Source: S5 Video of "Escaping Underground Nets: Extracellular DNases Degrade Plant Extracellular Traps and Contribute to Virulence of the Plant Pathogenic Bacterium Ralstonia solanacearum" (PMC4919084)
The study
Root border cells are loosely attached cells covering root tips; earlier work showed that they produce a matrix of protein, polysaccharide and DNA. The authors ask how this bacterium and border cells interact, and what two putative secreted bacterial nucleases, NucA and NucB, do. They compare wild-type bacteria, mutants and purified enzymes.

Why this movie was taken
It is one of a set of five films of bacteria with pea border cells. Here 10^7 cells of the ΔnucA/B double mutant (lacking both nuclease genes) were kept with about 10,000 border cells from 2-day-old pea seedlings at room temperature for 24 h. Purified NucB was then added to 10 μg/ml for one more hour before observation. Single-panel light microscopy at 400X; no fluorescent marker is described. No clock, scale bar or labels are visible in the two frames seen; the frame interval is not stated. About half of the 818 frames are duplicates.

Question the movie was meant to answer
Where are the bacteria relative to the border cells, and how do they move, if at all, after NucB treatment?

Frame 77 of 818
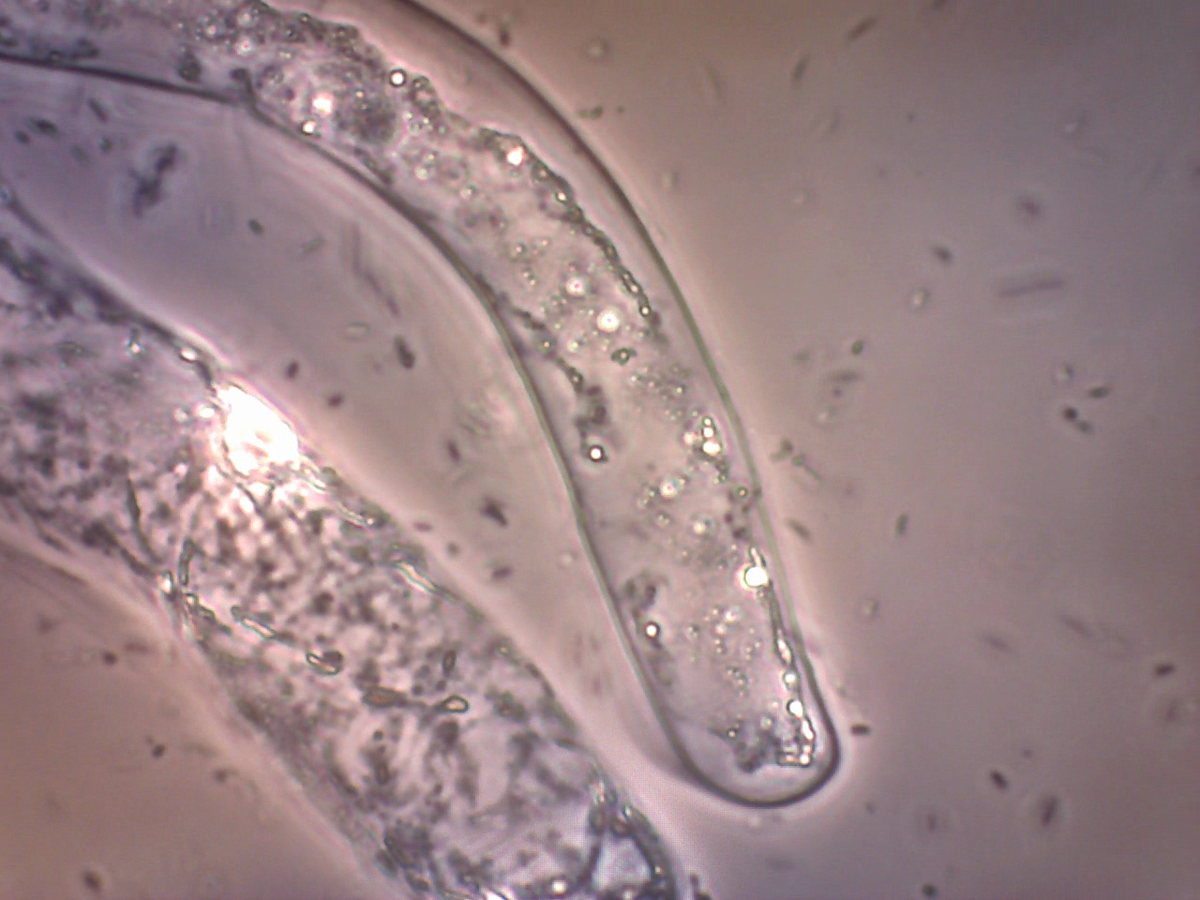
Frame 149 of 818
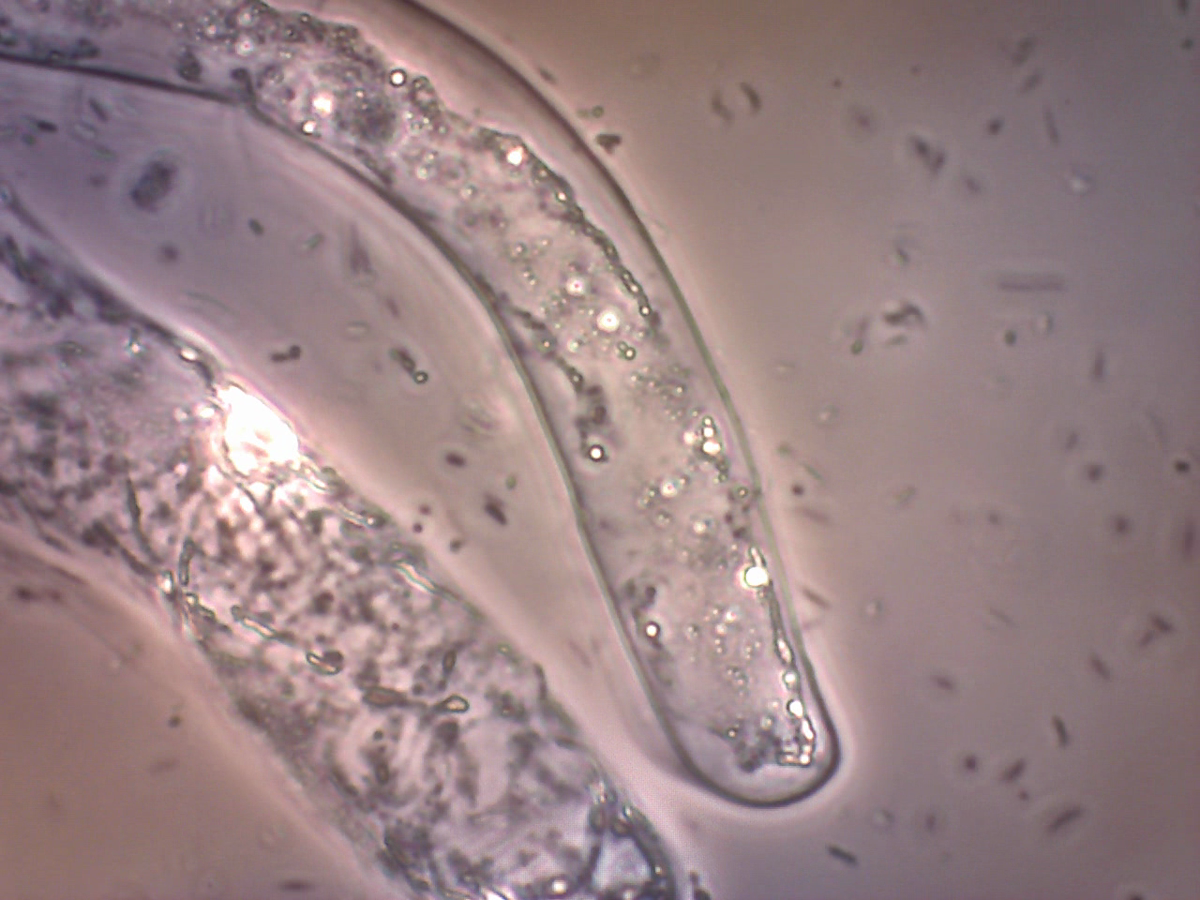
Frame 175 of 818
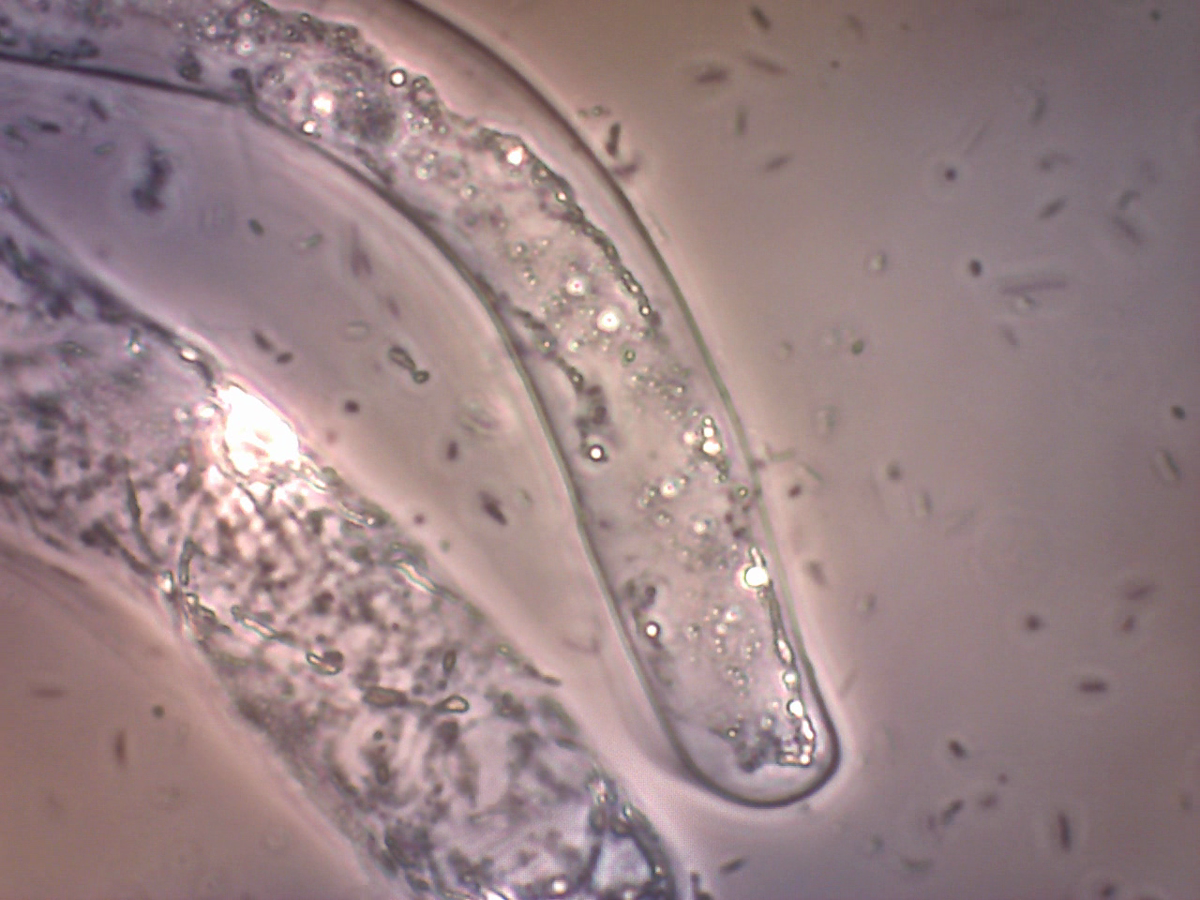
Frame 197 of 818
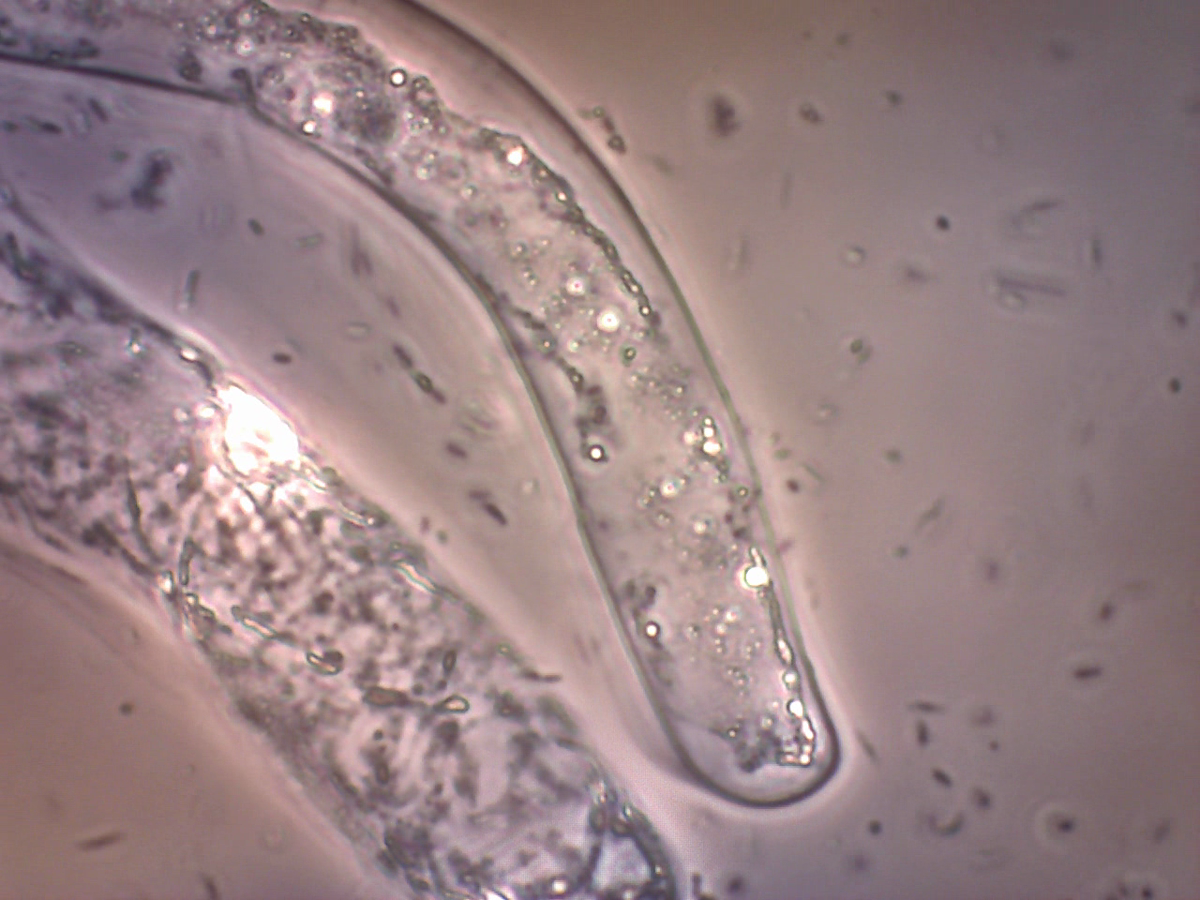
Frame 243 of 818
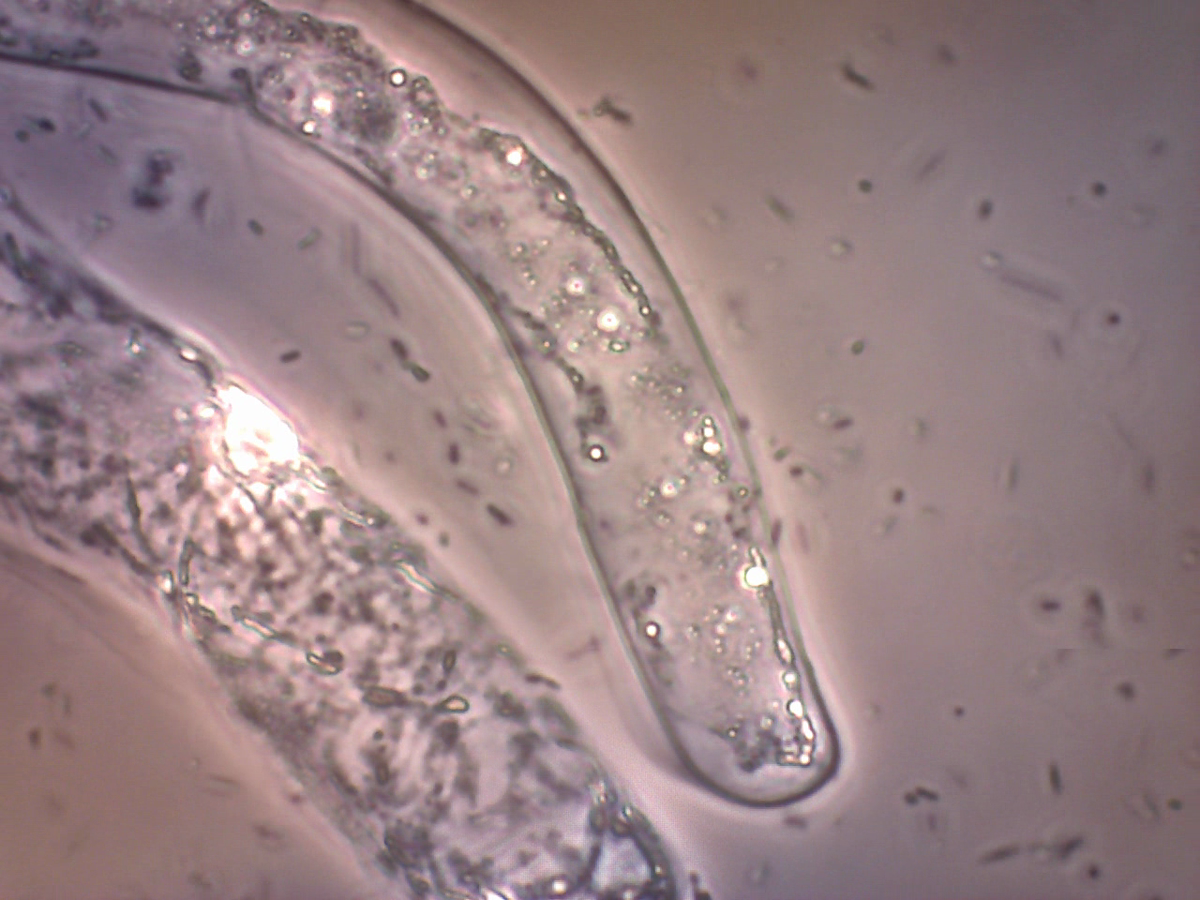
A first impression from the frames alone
Held bacteria line up in a file that continues a faint, fixed, kinked thread. Seen: a thin, faint, bent line keeps its place near the curved cell's inner wall in nearly every sampled frame. Down the gap, roughly along its extension, loosely held and pivoting bacteria fill intermediate positions. About two places are occupied at frame 1, and a string of about six single, spaced bodies is present by 243-304. The bodies turn independently but keep the line, which becomes less regular after about 540. Rods later lie beside and parallel to the thread (443, 607-630). Inference: the notes treat these as separate holds, but one unlabelled strand or sheet edge running parallel to the wall could hold them all. Border cell matrix contains polysaccharide and protein as well as DNA, so a strand surviving NucB might be a nuclease-resistant part. The thread could instead be a row of out-of-focus bacteria, a wall fold, or a contact line on the glass, and the alignment could partly reflect the shape of the gap.

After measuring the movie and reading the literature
Held bacteria beside a strip swimmers avoid
After an enzyme treatment said to free trapped bacteria, a loose row of bacteria is still held beside one pea root cell, next to a strip that swimming bacteria almost never enter, and the thread that seemed to link them turns out to be partly a moving body.

First, what went against the claim. Counted as one site per tracked body, 8 of 16 held sites fit one smooth curve, barely above random placing in the gap (5.7 expected, p=0.037) and no more than positions used by mobile bacteria (7.4, p=0.44). An earlier, stronger figure (13 of 22) counted hopping bodies repeatedly. The row also does not continue the thread: it is offset by 21 px near the thread and about 50 px farther on. Decisive tests, a stain and a focus series, are not available.

Ralstonia trapped by pea border cells is said to be released by NucB. Most bacteria in the film do swim, but several rods in the gap between two plant cells remain for up to 334 of 409 frames, turning separately; mean number on the row rises from 3.0 to 5.3 and falls to about 4. That part of the first reader's description holds.

The thread is not one fixed object. In 56 of 409 frames, in ten episodes, its middle third disappears and the part above the kink darkens; a body is folding about the kink. The lower piece is rod-like and still, the upper piece unresolved, and a weak residual line may be blur. Neighbouring row bodies show no shared jitter. A common strand is therefore not supported, though not excluded.

A more robust feature is next to it. The strip between row and curved cell is almost free of moving bacteria, 0.08-0.18% at 15-45 px against 5-6% at the row and 3.9% beside the convex wall of the same cell. Rods implanted by computer are detected there as well as elsewhere (148 vs 144 of 150).

Across all five films, 3 of 16 wall stretches show such a near-empty strip with still bacteria beyond it: S5, S4 (NucA) and S3 (no enzyme), all with the mutant. Two are intermediate and eleven have none. It is a local feature, not a general coat, and one film per treatment cannot link it to an enzyme.

A local mucilage layer is my best guess; haloes in tomato (S7B) and bacteria held in pine mucilage make it plausible. A shallow part of the chamber could do the same. Nor can the hold be called nuclease-resistant: Fig 4C shows, by eye, about 80% of starting DNA signal with NucB against 133% without, after six hours. Residual DNA may simply still hold these cells. What is left as new is modest: held cells and a swimmer-free strip in films described only as release.

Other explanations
1) Undigested DNA trap (about 20%). For: Fig 4C bars show roughly 80% of starting DNA signal with NucB against roughly 133% without enzyme after 6 h, and about 20% with DNase I (read by eye), so much DNA may remain, and treatment here lasted 1 h. The text's 'reduced to 30%' does not match the bars. This removes any inference that what holds these cells is nuclease-resistant. 2) Chamber geometry: shallow wedge, overhang or collapsed cell sheet shuts swimmers out of the strip (about 20%). For: only 3 of 16 stretches, one side of a cell only. No focus series can test it. 3) One continuous strand, not DNA, holding all (about 10%), the first reader's idea. For: hopping mostly along one axis, weak residual line. Against: offset, composite thread, no shared jitter. 4) Independent holds whose alignment follows the gap (about 5% as the whole account, but it does not explain the empty strip; the alignment itself is compatible with it, p=0.44). 5) Optical dirt or drift: rejected for lower thread and held rods.

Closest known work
Nearest: PMC4919084 (source, opened in passages): bacteria aligned on stained DNA strands, and mucilage haloes; same organism and cells. Left over: held cells remaining in the 'released' films, and a near-empty strip at some concave walls. PMC10630192 (opened, passages): pine; rhizobacteria stop on adhering to mucilage, and branched strands that DNA dyes do not stain occur entangled with bacteria; same idea of holding without DNA, but other plant, bacteria and no nuclease release or empty strip in passages read. PMC7650559 (opened, passages): soybean border-cell mucilage, ink haloes, xyloglucan/heteromannan fibrils; oomycete, not bacteria. PMC9947496 (opened, passages): pea mucilage described as a fibrillary web; nothing on exclusion in passages read. Ropitaux 2019 (pea xyloglucan/cellulose bridges) seen only as a citation.

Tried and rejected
Rejected: drift, repeated frames and optical dirt; a single unbroken visible thread; the row as the thread's extension; poor visibility in the empty strip. Withdrawn from my first version: chance alignment 'rejected' (p=0.44 against mobile positions), and the hint that wild type clears the layer. No support: shared jitter. Cannot be run: focus series, DNA and polysaccharide stains, enzyme series, time and pixel calibration, replicate films. Literature searches gave no direct hit for a swimmer-free layer round detached border cells; they cover titles and abstracts of open papers only.

